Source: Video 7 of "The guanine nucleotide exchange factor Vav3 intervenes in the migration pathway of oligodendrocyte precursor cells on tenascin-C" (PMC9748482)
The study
The authors grow oligospheres, free-floating spheres of oligodendrocyte precursor cells (OPCs), from the cortex of embryonic mice (E13.5-15.5), with or without the guanine nucleotide exchange factor Vav3. They plate whole spheres on different extracellular matrix proteins and film them to test what the substrate, Vav3 and Rho GTPase signalling do to OPC migration.

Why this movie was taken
It is an example of the time-lapse migration assay for wild-type (Vav3+/+) spheres on tenascin-R (TnR, 40 µg/ml over poly-L-ornithine), as the label in the frames says. No inhibitor is mentioned for this movie. It is a single greyscale panel that appears to be transmitted light, with no fluorescent marker. The large round dark bodies are the oligospheres. The assay took one image every 8 min for 24 h at 37°C at a fixed position; the file has 129 frames, fewer than that would give, so its exact time span is unsure. No clock or scale bar is visible in the frames.

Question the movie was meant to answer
How do wild-type oligospheres and their cells behave over time on tenascin-R?

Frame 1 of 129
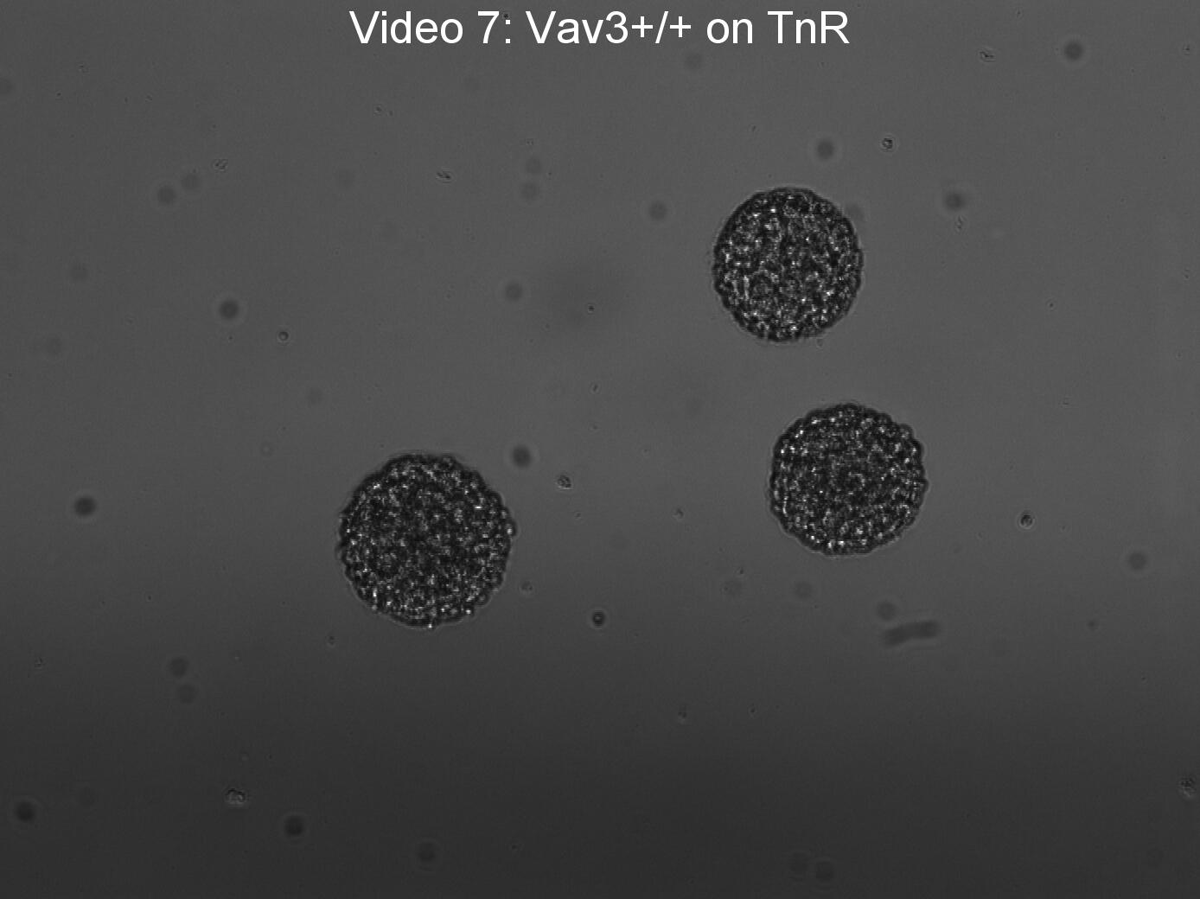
Three oligospheres, each a ball of many wild-type OPCs held together by cell-cell adhesion, sit on the tenascin-R substrate and have not yet visibly begun to spread or release cells. Their outlines are almost circular and finely scalloped, because rounded cells bulge from the surface, and the close-up shows no processes reaching out and no halo of emigrated cells. The dense interior reflects light scattering through many cell layers, so single cells can be made out only at the rim.

To leave, an OPC must grip the substrate, extend a leading process, pull its soma forward and loosen its hold on neighbours. In migrating cells generally, Rac and Cdc42 drive protrusion while RhoA drives contractility; Vav proteins can activate all three [PMC8882586], linking surface receptor signals to this actin machinery. Tenascin-R is a glycoprotein of the CNS matrix, made by mature oligodendrocytes and a subset of neurons; earlier work credits it with promoting oligodendrocyte adhesion while blocking OPC migration [PMC9179356]. The polycationic poly-L-ornithine beneath it probably adds charge-based attachment.

The movie therefore tests whether adhesion to this substrate and motility overcome cohesion within the sphere, with Vav3 intact. Emigration would appear as cells leaving the rim; weak adhesion might instead let whole spheres drift or meet. How firmly they are attached cannot be judged from one frame.

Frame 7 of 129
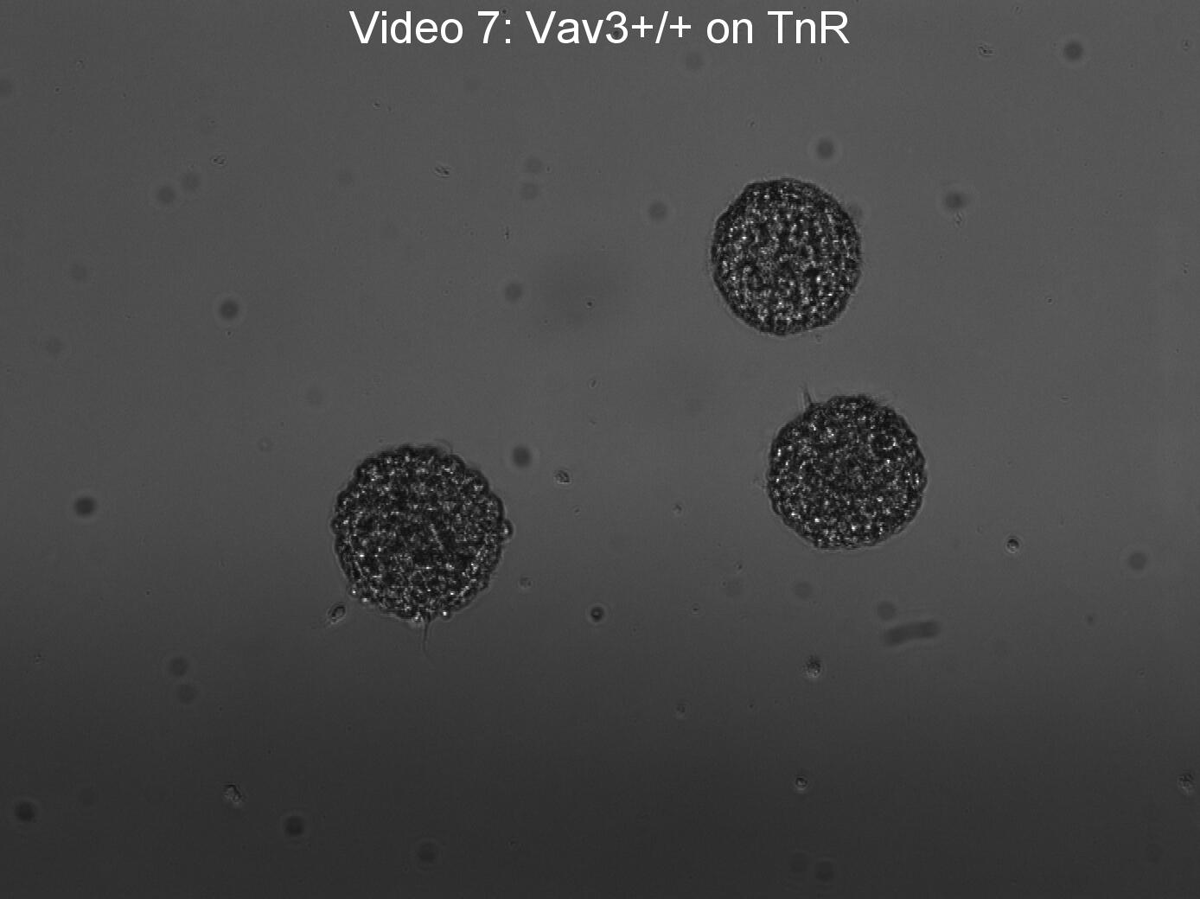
The largest sphere has already released its first OPC, while the spheres themselves stay round and cohesive. On its lower flank, where frame 1 shows a bare rim, a body bulges at frame 3, stands just outside with a short process at frame 4, still joined by a strand, and is free by about frame 6. The sequence points to exit from the rim rather than a loose cell touching down. A second cell may be preparing to follow: a thin process appears at the lower edge at frame 6 and is now about a quarter of the sphere's diameter long, with no soma beyond the rim.

The sphere in the middle of the trio also probes. From about frame 4 it puts out fine, hair-like processes on the side facing its upper neighbour, and one is still there now. These are probably actin-rich filopodia or young leading processes, consistent with Rac/Cdc42-driven protrusion downstream of adhesion receptors. That so few rim cells show them suggests that grip on tenascin-R is only just being established. The small bodies below the middle sphere shift quickly between frames and look like drifting cells or debris, so I would not count them as migrants. The spheres show no clear net travel.

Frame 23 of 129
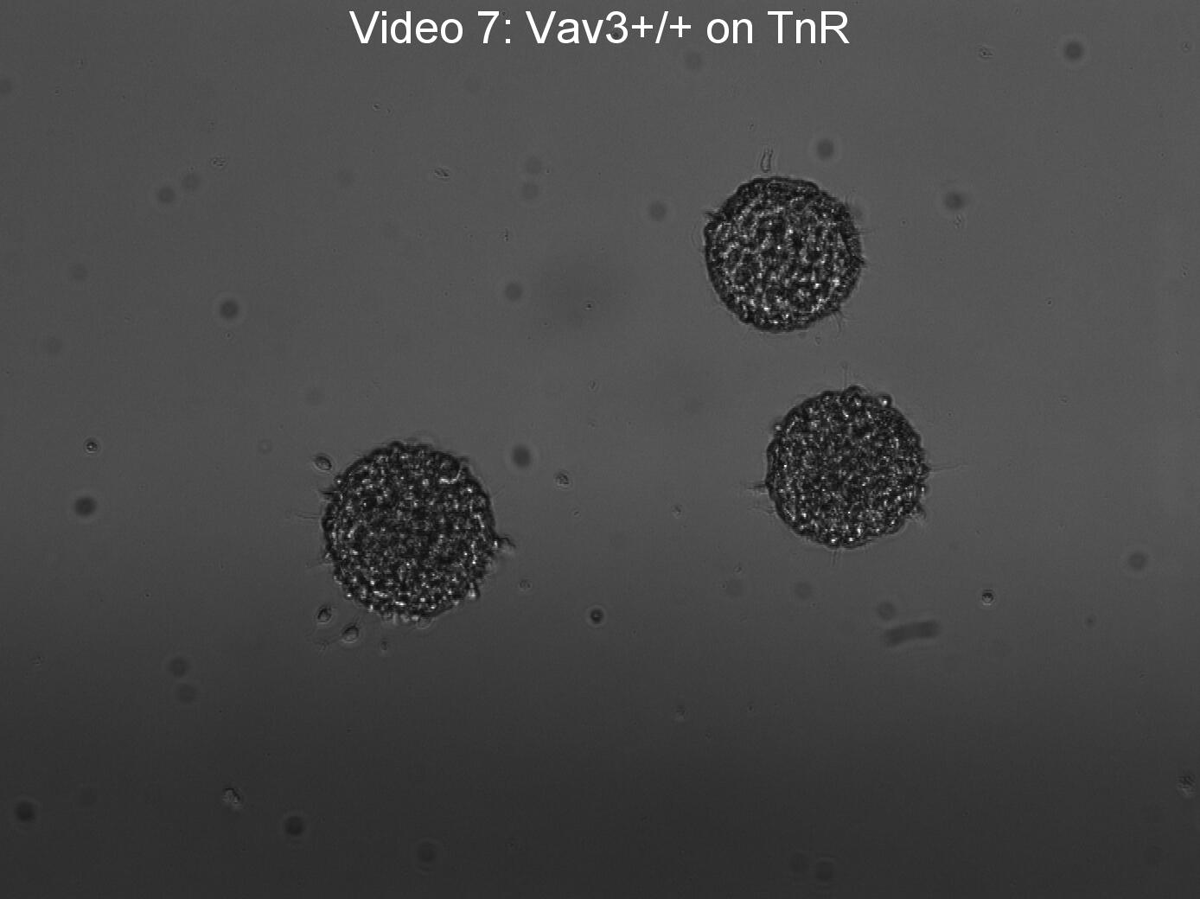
OPCs now leave the largest sphere one by one, and in several exits a process goes first and the soma follows. Its lower-edge process is followed by a soma beyond the rim at frame 9; a forked process nearby at frames 10-12 gives a second cell by frame 13, and the upper flank repeats the order by frame 16. The upper sphere, smooth before, extends paired processes around frames 17-19, and a slender cell lies free along them by frame 21. Adhesion under the process followed by actomyosin pulling would explain this, though nothing here reports force.

Leaving is already reversible. The lower-edge emigrant backs onto the rim by frame 17 and is no longer distinct by about frame 19, and the first emigrant, after moving outward until about frame 14, turns back toward the rim. No broad halo forms.

The middle sphere's processes facing its upper neighbour lengthen and multiply, then largely disappear, while others appear on its flanks, including a long, thin one, so many probes fail to form lasting attachments. All three spheres remain round, so cohesion still dominates. The largest shifts by less than a tenth of its diameter toward its emigrant-rich side, too little to establish traction.

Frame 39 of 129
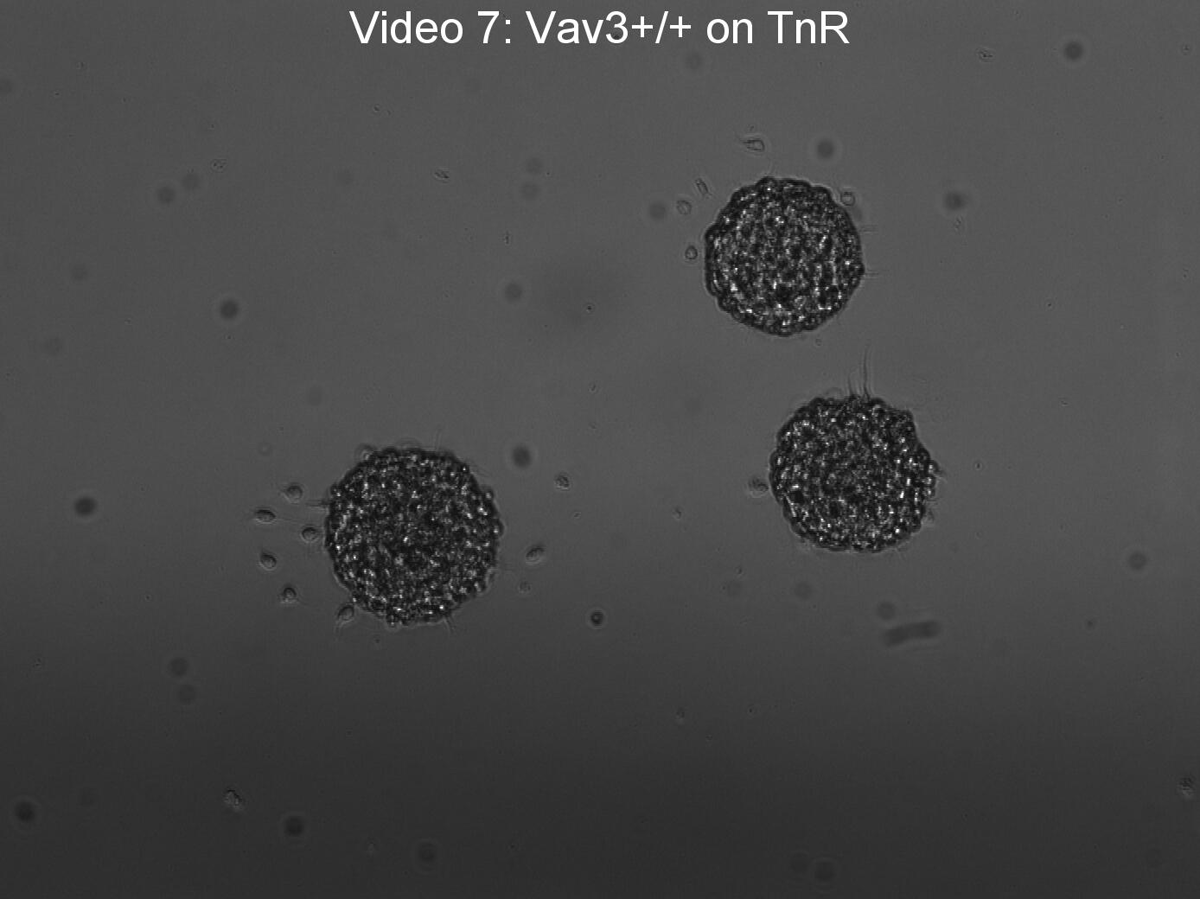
OPCs are now leaving all three spheres as single cells, so adhesion and motility on tenascin-R can overcome cohesion at the rim. On the largest sphere's side facing the middle one, a soma stands just off the rim at frame 24, elongates, opens a clear gap by about frame 31 and then moves slowly away. On the opposite flank, a long process persists at the rim from about frame 28 before its soma travels out along it at frames 35-36, one of about half a dozen small, tapered cells in a loose, one-sided arc. The upper sphere gains several cells just off its rim, while the middle sphere lags, with one cell emerging beside it by frame 34.

Not every cell that leaves stays out. At the upper end of the arc, one emigrant closes on the rim, touches it at frame 36 and is no longer distinct by frame 38, and a body that stood off the middle sphere's far lower flank has largely sunk back by frame 39. Retained cell-cell adhesion is the likely cause.

The gaps between cells argue against a cohesive advancing sheet. The middle sphere's long processes toward its upper neighbour return and persist, suggesting steadier attachment without a soma yet following. The spheres stay round, and the largest shifts slightly away from its crowded flank, which weakens the idea that emigrants pull it along.

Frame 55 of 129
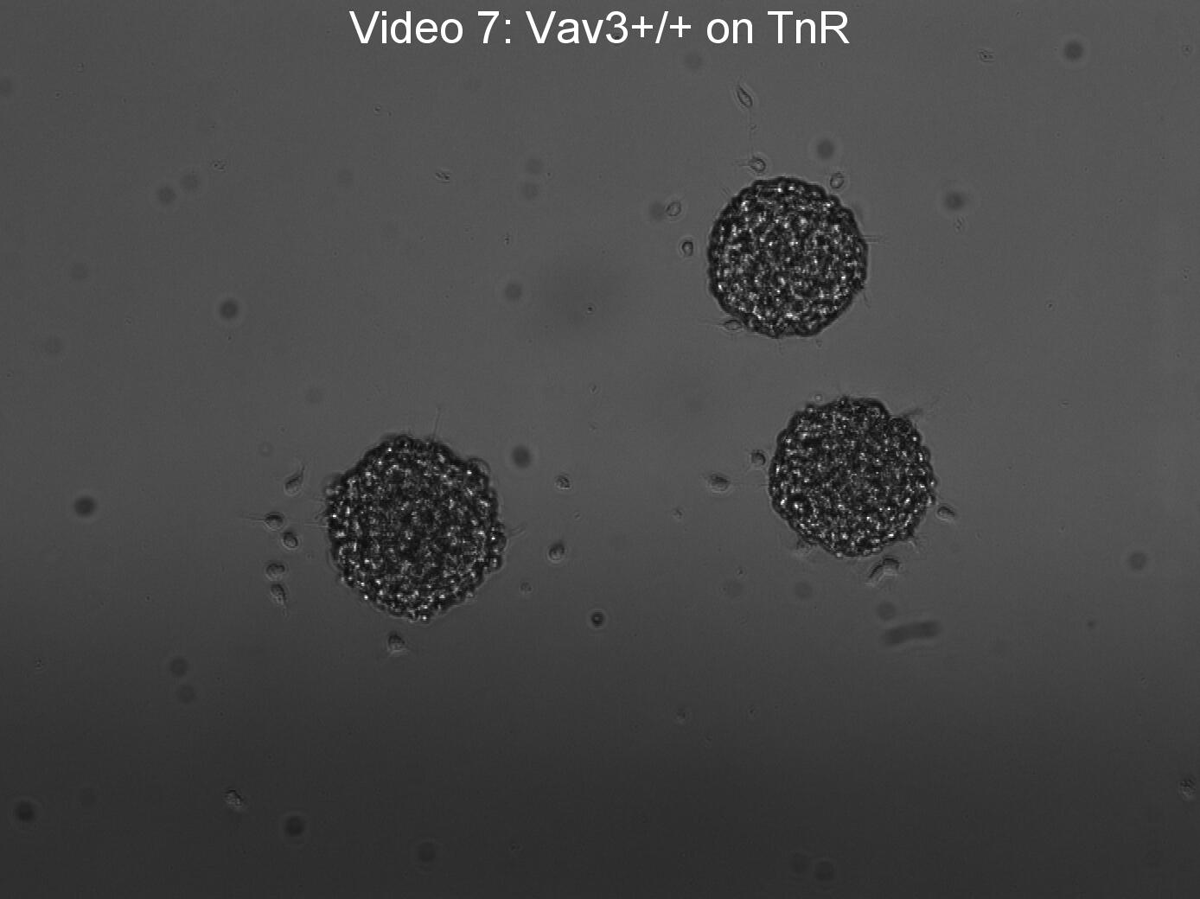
Single-cell emigration now involves the middle sphere too, which until now had lagged. The OPC beside its flank facing the largest sphere pulls clear by about frame 47 and keeps moving outward, and a second cell emerges behind it by frame 50. More cells then appear just off its opposite lower flank. The upper sphere does the same: its leading emigrant becomes spindle-shaped and advances with a thin process toward the sphere, while another cell follows, its processes at frames 44-46 preceding a free soma at frame 49. This suggests repeated release at permissive rim sites, perhaps because early cells or local matrix ease exit, though chance could also explain it.

Leaving does not ensure sustained travel. On the largest sphere's lower flank, one arc cell settles back against the rim by frame 41 and is no longer distinct by about frame 46, while a new cell emerges nearby at frame 44. The crowded arc hardly widens, and its outermost cell goes out and returns, consistent with unstable polarity or weak directional cues. The middle sphere's long processes toward its neighbour shorten sharply at frame 41 and persist only as short, changing ones, so those attachments did not hold. All three spheres stay compact.

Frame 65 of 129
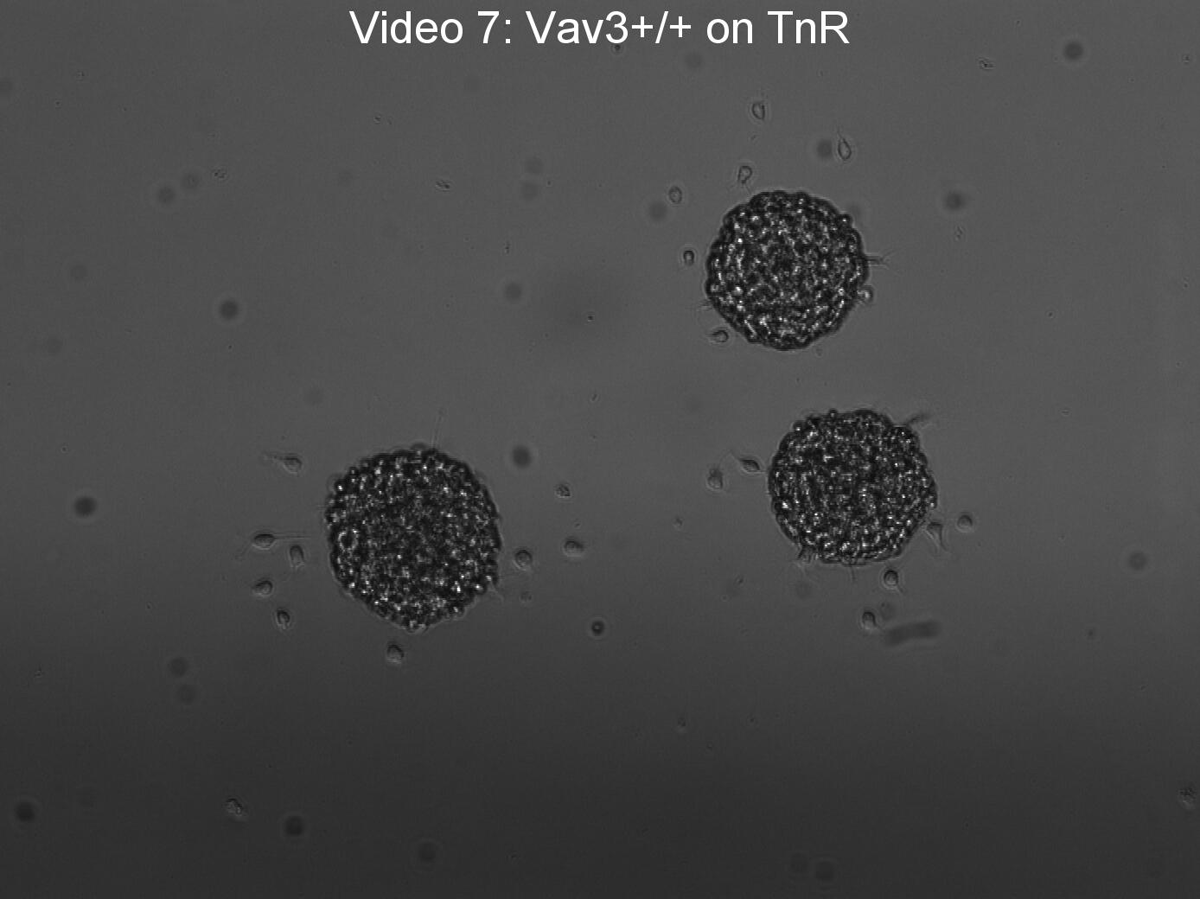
Release of single OPCs continues around all three spheres, again close to earlier exit sites. On the largest sphere's side facing the middle one, a rim process at frames 54-56 gives way to a bulging soma from about frame 57, which elongates, separates around frame 62 and follows the earlier emigrant, itself now further out. The upper sphere also frees a cell from its lower flank. The repetition supports locally permissive exit sites, though it doesn't show what makes them so.

Motility differs between free cells, and some reverse. Below the middle sphere, two touching cells separate by frame 58 and one travels outward, perhaps helped by contact repulsion. Above the upper sphere, the leading emigrant loses its process toward the sphere, turns back and drops closer until about frame 61, then moves out again, while a neighbour advances. The middle sphere's leading cell gains little distance while the one behind it elongates and extends processes, consistent with intermittent polarization and traction.

The spheres stay compact. Their jumps between frames are shared with settled particles and are field drift; measured against those particles, the largest sphere has moved by less than a tenth of its diameter, so sphere movement says little about traction.

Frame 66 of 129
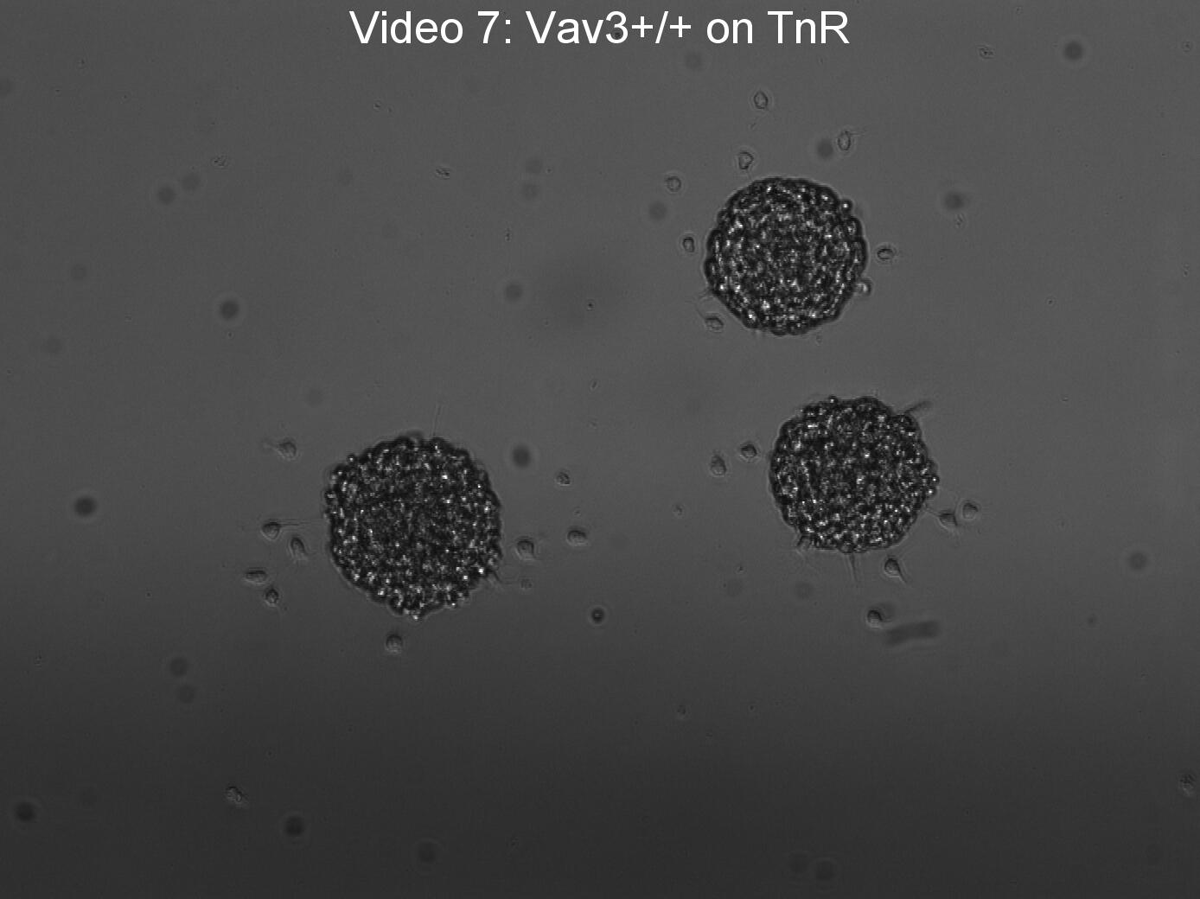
The upper sphere releases another OPC, and here too the leading process comes before the soma. At frame 65 a pair of thin processes reaches out from its flank away from the largest sphere, with no cell body beyond the rim. By frame 66 a compact cell sits just outside almost the same spot, and the processes are no longer clear. The likely sequence is adhesion of the process to the substrate, then actomyosin contraction that pulls the soma out and breaks its contacts with neighbours, though one interval cannot prove it's the same cell.

Near the middle sphere, the elongated cell behind the leading emigrant withdraws its processes and rounds up without advancing, so its polarization was brief. On the lower flank, two free cells move slightly outward while a rim process lengthens.

The spheres, cells and settled particles all jump together, which is field displacement, not migration.

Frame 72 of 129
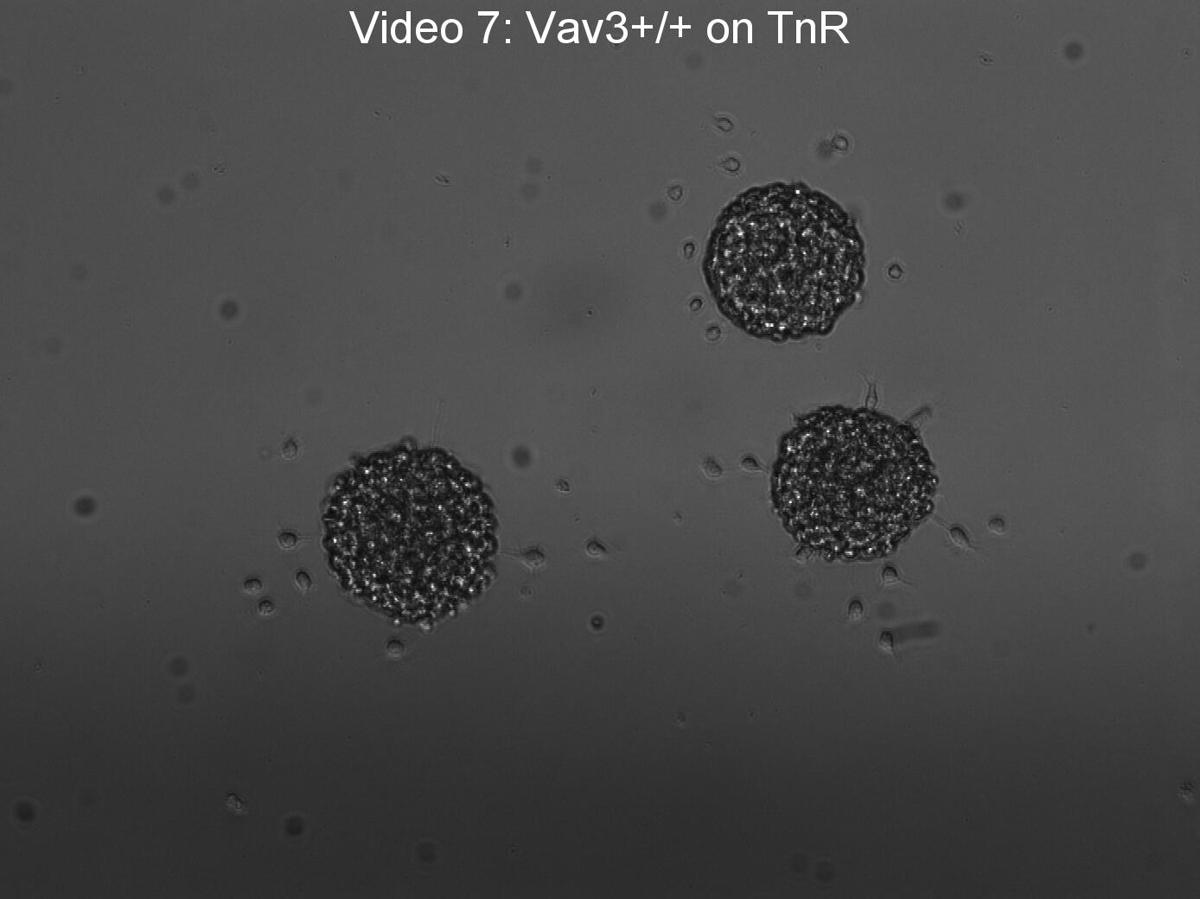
Two more OPCs leave the spheres, and both exits strengthen the idea that a process goes first and the soma follows. On the middle sphere's lower flank, the long rim process persists and thickens to frame 68, then by frame 69 a spindle-shaped cell lies free along the same line and continues outward. On the upper sphere's lower flank, processes precede an elongated body beside the rim at frame 70. The slow protrusion and abrupt exit suggest that adhesion matures under the process before actomyosin force overcomes cell-cell contacts.

The middle sphere also extends a forked, slender protrusion toward its upper neighbour by frame 72, perhaps the start of another exit.

Free cells still lack a common direction. Beside the middle sphere, the outer cell of a pair advances while the inner one stretches between the rim and the open substrate. Yet one cell in the largest sphere's arc moves back toward the rim, and the upper sphere's outermost cell moves mainly sideways. This favours weak guidance over steady outward migration.

